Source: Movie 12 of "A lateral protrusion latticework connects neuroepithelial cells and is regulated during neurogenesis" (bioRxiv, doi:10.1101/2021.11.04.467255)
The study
The authors film the apical ends (endfeet) of neuroepithelial cells in the chick embryonic spinal cord, and describe the shape, movement and cytoskeleton of the membrane protrusions these endfeet make, including sub-apical protrusions that run sideways within the tissue ("lateral protrusions").

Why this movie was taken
It is part of the description of lateral protrusions in untreated tissue. The neural tube was electroporated at stage HH10-12 with the membrane marker pm-mKate2 and three hours later with pm-eGFP, to give a mosaic of cells in different colours; untransfected cells between them are not visible. Explants were filmed live at HH17-18, viewed enface from the apical surface. Frames are maximum intensity projections of deconvolved stacks. Left panel, magenta (pm-mKate2, inferred from the colours); middle, green (pm-eGFP, inferred); right, merge of the same field. The printed clock runs from 00:00 to 10:00, read as min:s; 61 frames, so about 10 s apart. No scale bar is visible in the frames supplied.

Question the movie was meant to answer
How do protrusions of separately labelled cells behave over time, and how do they behave relative to one another?

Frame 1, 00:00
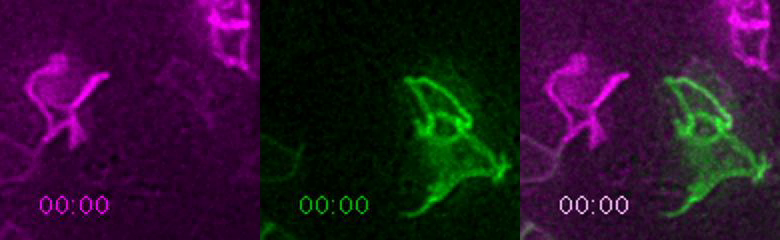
The apical surface of the spinal cord neuroepithelium is a sheet of tightly packed endfeet, the narrow ends of elongated progenitors that reach the lumen. In the chick neural tube, N-cadherin junctions backed by an actomyosin cable hold each endfoot to its neighbours (PMC5653239), so each normally appears as a small polygon. Just below that belt, these cells also send membrane sideways between or along neighbours, which could let them touch cells beyond those they share a junction with. The mosaic labelling makes such processes traceable to their owners; the movie asks how they extend and retract, and what happens when processes from different cells come near each other.

At the start the cells already have protrusions. The pm-mKate2 cell sends a stout, blunt process from a corner of its endfoot toward the pm-eGFP group. At its opposite end it carries two short arms, a splayed one nearer the group and a slimmer one reaching the border of a dimly labelled neighbour. In the pm-eGFP group, membrane outlines a pointed endfoot facing the pm-mKate2 cell and a small round one beside it. A long tapering process leaves the group's flank and curves back toward the pm-mKate2 cell's side, and the corner farthest from that cell ends in a short fork. The facing tips do not touch; the dark space between them is probably occupied by unlabelled endfeet. Because depth is flattened in the projection, a sub-apical position cannot be confirmed here.

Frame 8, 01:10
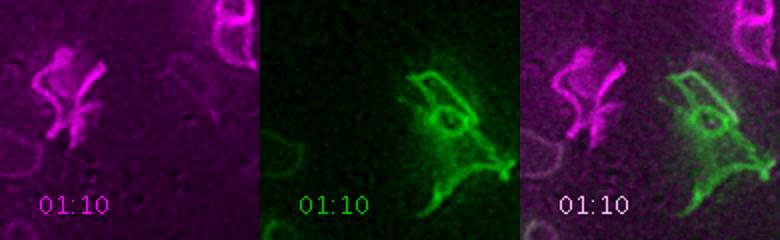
Both labelled cells put out new, thin processes into the gap between them within about a minute, while their endfoot outlines largely persist. The pm-mKate2 cell remodels its splayed protrusion quickly: a fine extension is visible at its end around 00:40-00:50 but has gone by 01:10. From about 00:40 a separate side branch buds near its base and lengthens toward the pm-eGFP group. The stout process hardly lengthens and only its tip changes shape, so it is the more stable structure.

Over the same period the pm-eGFP group extends a faint, slender process from its near side, below the pointed corner. Growth and loss over tens of seconds fit local actin assembly and disassembly, with branched networks probably supporting the splayed part and bundles the fine ones, though actin is not labelled here. The new processes remain well apart, so their facing growth could be independent exploration rather than attraction.

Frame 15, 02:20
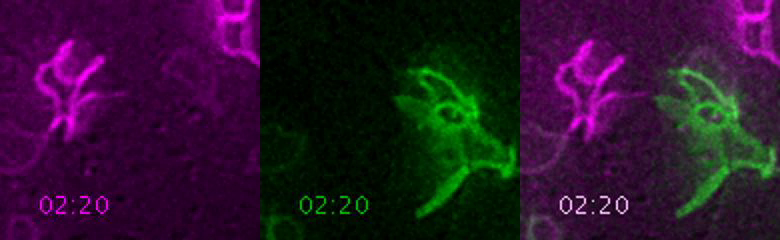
The two labelled cells nearly bridge the gap between them, using differently shaped protrusions. The pm-mKate2 cell's side branch shortens and regrows without net advance until about 02:00, then shoots out a hair-thin process in the last 10-20 s, aimed at the pm-eGFP group. Another fine process, from its splayed arm, is clearest around 01:30-01:40 and is gone by 02:00, so most probes are short-lived while the stout process persists.

The same cell's endfoot remodels too. An inner membrane border that lay close to the two arms sweeps toward the opposite edge, so the darker compartment behind it lengthens about twofold by 02:20, probably because a membrane fold or sheet across the endfoot is drawing back.

The pm-eGFP group's slender near-side process broadens from about 01:30 and becomes a leaf-shaped sheet by 02:20, its tip facing the incoming process. Its flank process fills out into a straighter blade. Such thread-to-sheet conversion suggests a switch from bundled to branched actin, though actin is unlabelled.

A small gap still separates the tips, so contact is not shown. The sheet began widening before the thin process arrived, so touch by that process did not trigger it; attraction remains possible but unproven.

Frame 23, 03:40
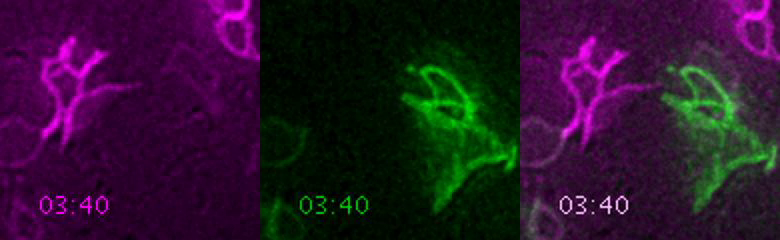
The two cells bring their tips together for the first time, draw back and approach again. At 02:30 the faint end of the pm-mKate2 thread reaches the tip of the pm-eGFP leaf-shaped sheet with no resolvable gap. By 02:40 the sheet has narrowed into a blunt finger that is at its longest, beside the thread's end, and both then withdraw until about 03:00-03:10. The thread regrows to its longest at 03:40, while a sharper finger lies close beside its path. Brief touch followed by withdrawal is one reading; independent cycles of protrusion are equally possible, and the projection cannot prove contact.

Unlike the earlier probes, this thread survives the whole interval and brightens by 03:40, perhaps because its actin core is being reinforced. The same cell's splayed arm sends out a spike, longest around 03:30 and already shorter by 03:40.

The endfeet change shape as well. The pm-mKate2 cell's inner border reaches the opposite edge by about 03:20, leaving one larger compartment, and the small round pm-eGFP endfoot continues to flatten, now about a quarter narrower across its short axis than at the start. The cortex may be contracting there, or neighbours pressing on it.

The pm-eGFP flank blade fans into a broad sheet by 03:00, without any visible labelled partner nearby, so such reshaping need not require contact between labelled cells. Unlabelled neighbours could still influence it.

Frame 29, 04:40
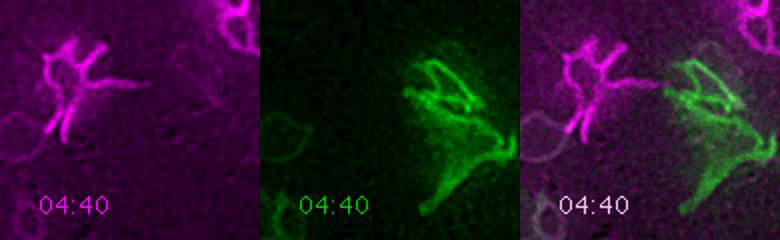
The two labelled cells bring their process tips together again and keep them within a hair's breadth for about 30 s. The pm-eGFP finger extends and tapers between 03:50 and 04:10 and meets the tip of the pm-mKate2 process, which has changed little in length. At 04:20 the finger draws back slightly and a small gap shows, but the pm-mKate2 process then lengthens and closes it by 04:30. By 04:40 the finger is blunt and holds its place, while a faint thread from the pm-mKate2 tip reaches past it along its edge. So one tip advances and then the other, with the advance changing sides within 20 s. Flattened depth and limited resolution mean true membrane contact, or adhesion, is still unproven.

The pm-mKate2 process straightens and joins the endfoot more squarely by 04:20-04:40. It has been brightening since it formed and brightens further from 04:10, so contact is unlikely to have started this but could have added to it. Added actin or membrane is a plausible cause. The nearby endfoot border dims below this base, probably as membrane rearranges or shifts in depth. The slimmer arm at the cell's other end briefly lengthens along the dim neighbour's border around 03:50-04:00, then shortens.

The pm-eGFP flank sheet persists and its tip reaches slightly farther, so it is less transient than the fine probes.

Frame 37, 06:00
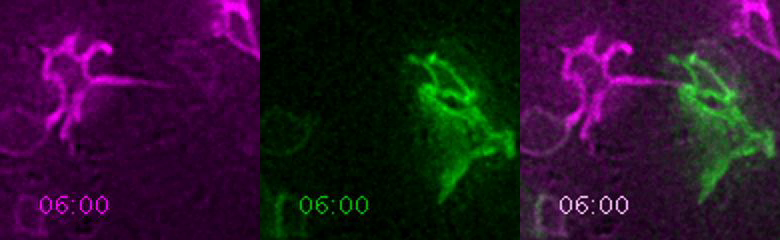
The pm-mKate2 process grows along the pm-eGFP finger before the finger retracts, then keeps lengthening into the space the finger leaves. Its faint distal thread advances past the finger's tip until the two lie side by side at 05:20, while the finger thins but hardly shortens. The finger then shortens between 05:20 and 05:40 into a rounded, bright border, and the thread overlaps that border by 05:50-06:00. The thicker base also extends outward, probably as actin or membrane is added behind the tip. Because the thread was already advancing, its growth did not need the finger to tow it, although an adhesive side-by-side contact could have helped later. The finger's collapse after the overlap could be a response to touch or an independent cycle. Projection leaves these possible, and could overlay processes at different depths.

The pm-mKate2 cell's stout process bends into a hook by 05:30 without clear retraction. A thin spike from its splayed arm lengthens through 05:20-05:30, then shortens by 06:00, so each protrusion is regulated locally. The pm-eGFP flank sheet withdraws its tip, while a short, knobbed process persists at the group's upper corner.

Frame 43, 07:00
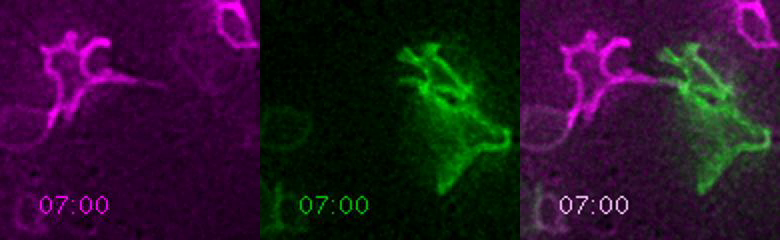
The pm-eGFP group reverses its retreat and sends a new finger back toward the pm-mKate2 process, so the two again run side by side, with their longest overlap so far. The pm-mKate2 thread stays close to the pm-eGFP border until about 06:30, then fades or shortens at 06:40 as a small finger buds there. By 07:00 that finger has lengthened and overlaps the thread, which is visible again. Regrowth at the apposition site fits a local contact signal restarting actin assembly, but an independent protrusion cycle could look the same, and the projection could overlay processes at different depths.

The pm-mKate2 process broadens at its base into a wedge continuous with the splayed arm, the one nearer the pm-eGFP group, which shortens markedly between 06:10 and 07:00, perhaps because membrane and cortex are being redistributed. Its hooked process stays stable. Away from the meeting site, the pm-eGFP upper corner forks, and the fork at the group's outermost corner opens into a rounded loop, so remodelling is not confined to the apposed membranes.

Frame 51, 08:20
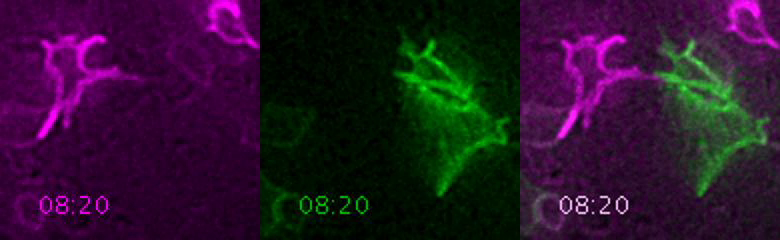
The paired processes stay in close apposition, but their overlap shrinks. The pm-mKate2 thread runs along the pm-eGFP finger until about 07:40, then shortens by 07:50 to a stubby end at the finger's tip. By 08:10-08:20 only a faint thread still reaches that tip. Neither cell collapses its process, which argues against strong contact repulsion. The cells could be held by weak adhesion or simply be neighbouring in projection; the fading suggests the thread is thinning or shifting in depth.

Meanwhile the pm-mKate2 cell extends the slimmer of its two arms, the one facing away from the pm-eGFP group. Between about 07:20 and 08:10 it lengthens and brightens into a straight rod along the dimly labelled neighbour's border, probably through bundled actin growth and added or folded membrane. The knob on the cell's opposite edge flattens, while the hook persists.

The loop at the pm-eGFP group's outermost corner collapses into a small forked tip by 08:10-08:20, and the upper corner sharpens into a thin spike, so remodelling remains locally controlled.

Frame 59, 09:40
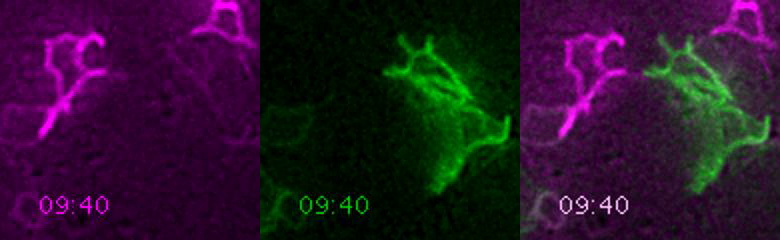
The meeting point of the apposed processes shifts back toward the pm-mKate2 cell, then the tips part. Its thread still overlaps the pm-eGFP finger at 08:30 but shortens by 08:50, while the finger keeps advancing, so the tips remain abutting until about 09:10. The finger's advance as the other process shrinks fits adhesive tips transmitting pull, but growth into free space is just as likely. By 09:30 both tips have drawn back and a gap opens, and the pm-mKate2 shaft withdraws further; at 09:40 a very faint strand spans the gap, perhaps a stretched tether or a regrowing thread.

The pm-mKate2 cell also draws in its splayed arm, the one nearer the pm-eGFP group, whose base merges with the rod's. The adjoining endfoot border straightens, probably under cortical tension. Its long-stable hook briefly ruffles at 09:30, then curls. Beyond the pm-eGFP group, a second pm-mKate2 cell extends a pointed process between about 09:10 and 09:40.

Meanwhile, the pm-eGFP upper spike shortens and thickens, and the fork at the outermost corner becomes a single upturned blade, so withdrawal and growth still coexist within the group.

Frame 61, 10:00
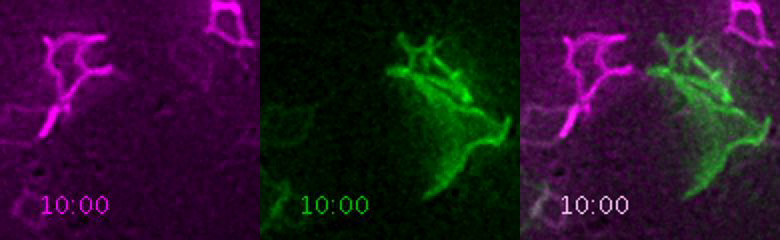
The paired processes end the movie still linked, or nearly so, because the pm-mKate2 cell keeps its faint strand across the gap for the full 20 s. Its persistence makes it a real membrane thread, and by 10:00 the brighter shaft behind it has thickened and advanced slightly, narrowing the gap. This favours renewed growth along the thread over a passive tether about to snap, though the thread now angles just below the pm-eGFP finger, so contact is still not shown. The finger holds its position and broadens, probably by adding membrane or actin behind its tip.

The hook uncurls into a straight rod by 09:50 and stays so, perhaps stiffened by actin bundling. A second pm-mKate2 cell beyond the pm-eGFP group withdraws its pointed process almost completely.

Over ten minutes, these cells repeatedly approach, appose and re-approach without wholesale collapse, while remodelling elsewhere independently. That fits exploratory protrusions with transient contacts, but adhesion or signalling would need direct tests.

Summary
Neuroepithelial progenitors pack their endfeet into the apical sheet while extending membrane sideways, so cells could reach beyond their junctional neighbours. Here a pm-mKate2 cell and a pm-eGFP group remodel such processes over tens of seconds. Their endfeet change more slowly: the pm-mKate2 cell's inner border sweeps across its endfoot by about 03:20, and a small round pm-eGFP endfoot flattens by about a third by 04:40. Thin probes appear and vanish in the first two minutes, whereas the pm-mKate2 cell's stout process persists throughout, bending into a hook and later straightening. A lasting pm-mKate2 process forms after 02:00 and first reaches a pm-eGFP leaf-shaped sheet at 02:30. The tips draw back, meet again at 04:10-04:30, run side by side at 05:20, stay close as the finger then retracts (to 06:00), overlap most from 07:00 to 07:40, abut again until about 09:10, then part. At 10:00 only a faint strand reaches toward the finger. Elsewhere, blades, forks and rods grow and shrink independently. Locally controlled actin probably drives this; it is unlabelled here, but companion movies of this tissue show F-tractin in such processes, and EB3 comets, which mark growing microtubules, moving into one.

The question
The movie answers the first part clearly: protrusions of separately labelled cells extend, retract, branch and change shape within tens of seconds, and one cell can keep stable and short-lived processes at once (00:00-02:20; 05:30-06:00). It answers the second part only partly. Facing processes repeatedly meet tip to tip (02:30, 04:10-04:30, 08:50-09:10) or lie along each other (05:20, 07:00-07:40), withdraw and return, without wholesale collapse. Another labelled pair in a companion movie also keeps tips close or abutting for minutes, so this is not unique to one pair. That fits transient contact, but flattened depth and limited resolution leave touch unproven. Attraction, adhesion and signalling cannot be separated from independent exploration, especially with unlabelled cells between them. In cultured neurons, filopodia do form transient contacts with one another that hold cadherin and nectin adhesion components (PMC3788765), so adhesion is a reasonable hypothesis here.

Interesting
1. The meeting point travels with the tips, but not simply by towing. The pm-mKate2 thread grows past the finger's tip before the finger shortens (04:40-05:40), then fills the vacated space; later the finger advances as the pm-mKate2 process shortens (08:30-09:10). Touch might trigger the finger's retraction, or weak adhesion might transmit pull. Confidence is low. Test with three-dimensional imaging, split-GFP contact reporters, laser cutting of one process and cadherin perturbation.

2. The pm-eGFP near-side process changes from thread to sheet to finger (01:30-02:40), and the flank process also changes form. The shape change is clear; a switch between branched and bundled actin is a guess. Test with actin, Arp2/3 and fascin reporters, plus acute Arp2/3 or formin inhibition.

3. The pm-mKate2 cell extends a rod along a dimly labelled neighbour's border (07:20-08:10), after a brief extension there at 03:50-04:00. Its adjacent arm shortens just before the rod grows (06:10-07:00) and again later (by 09:40). Neighbour membranes might guide growth, and arms might compete for membrane or actin. Confidence is low, from one case. Test by measuring alignment and arm lengths across many cells with all borders labelled, then ablating one arm.

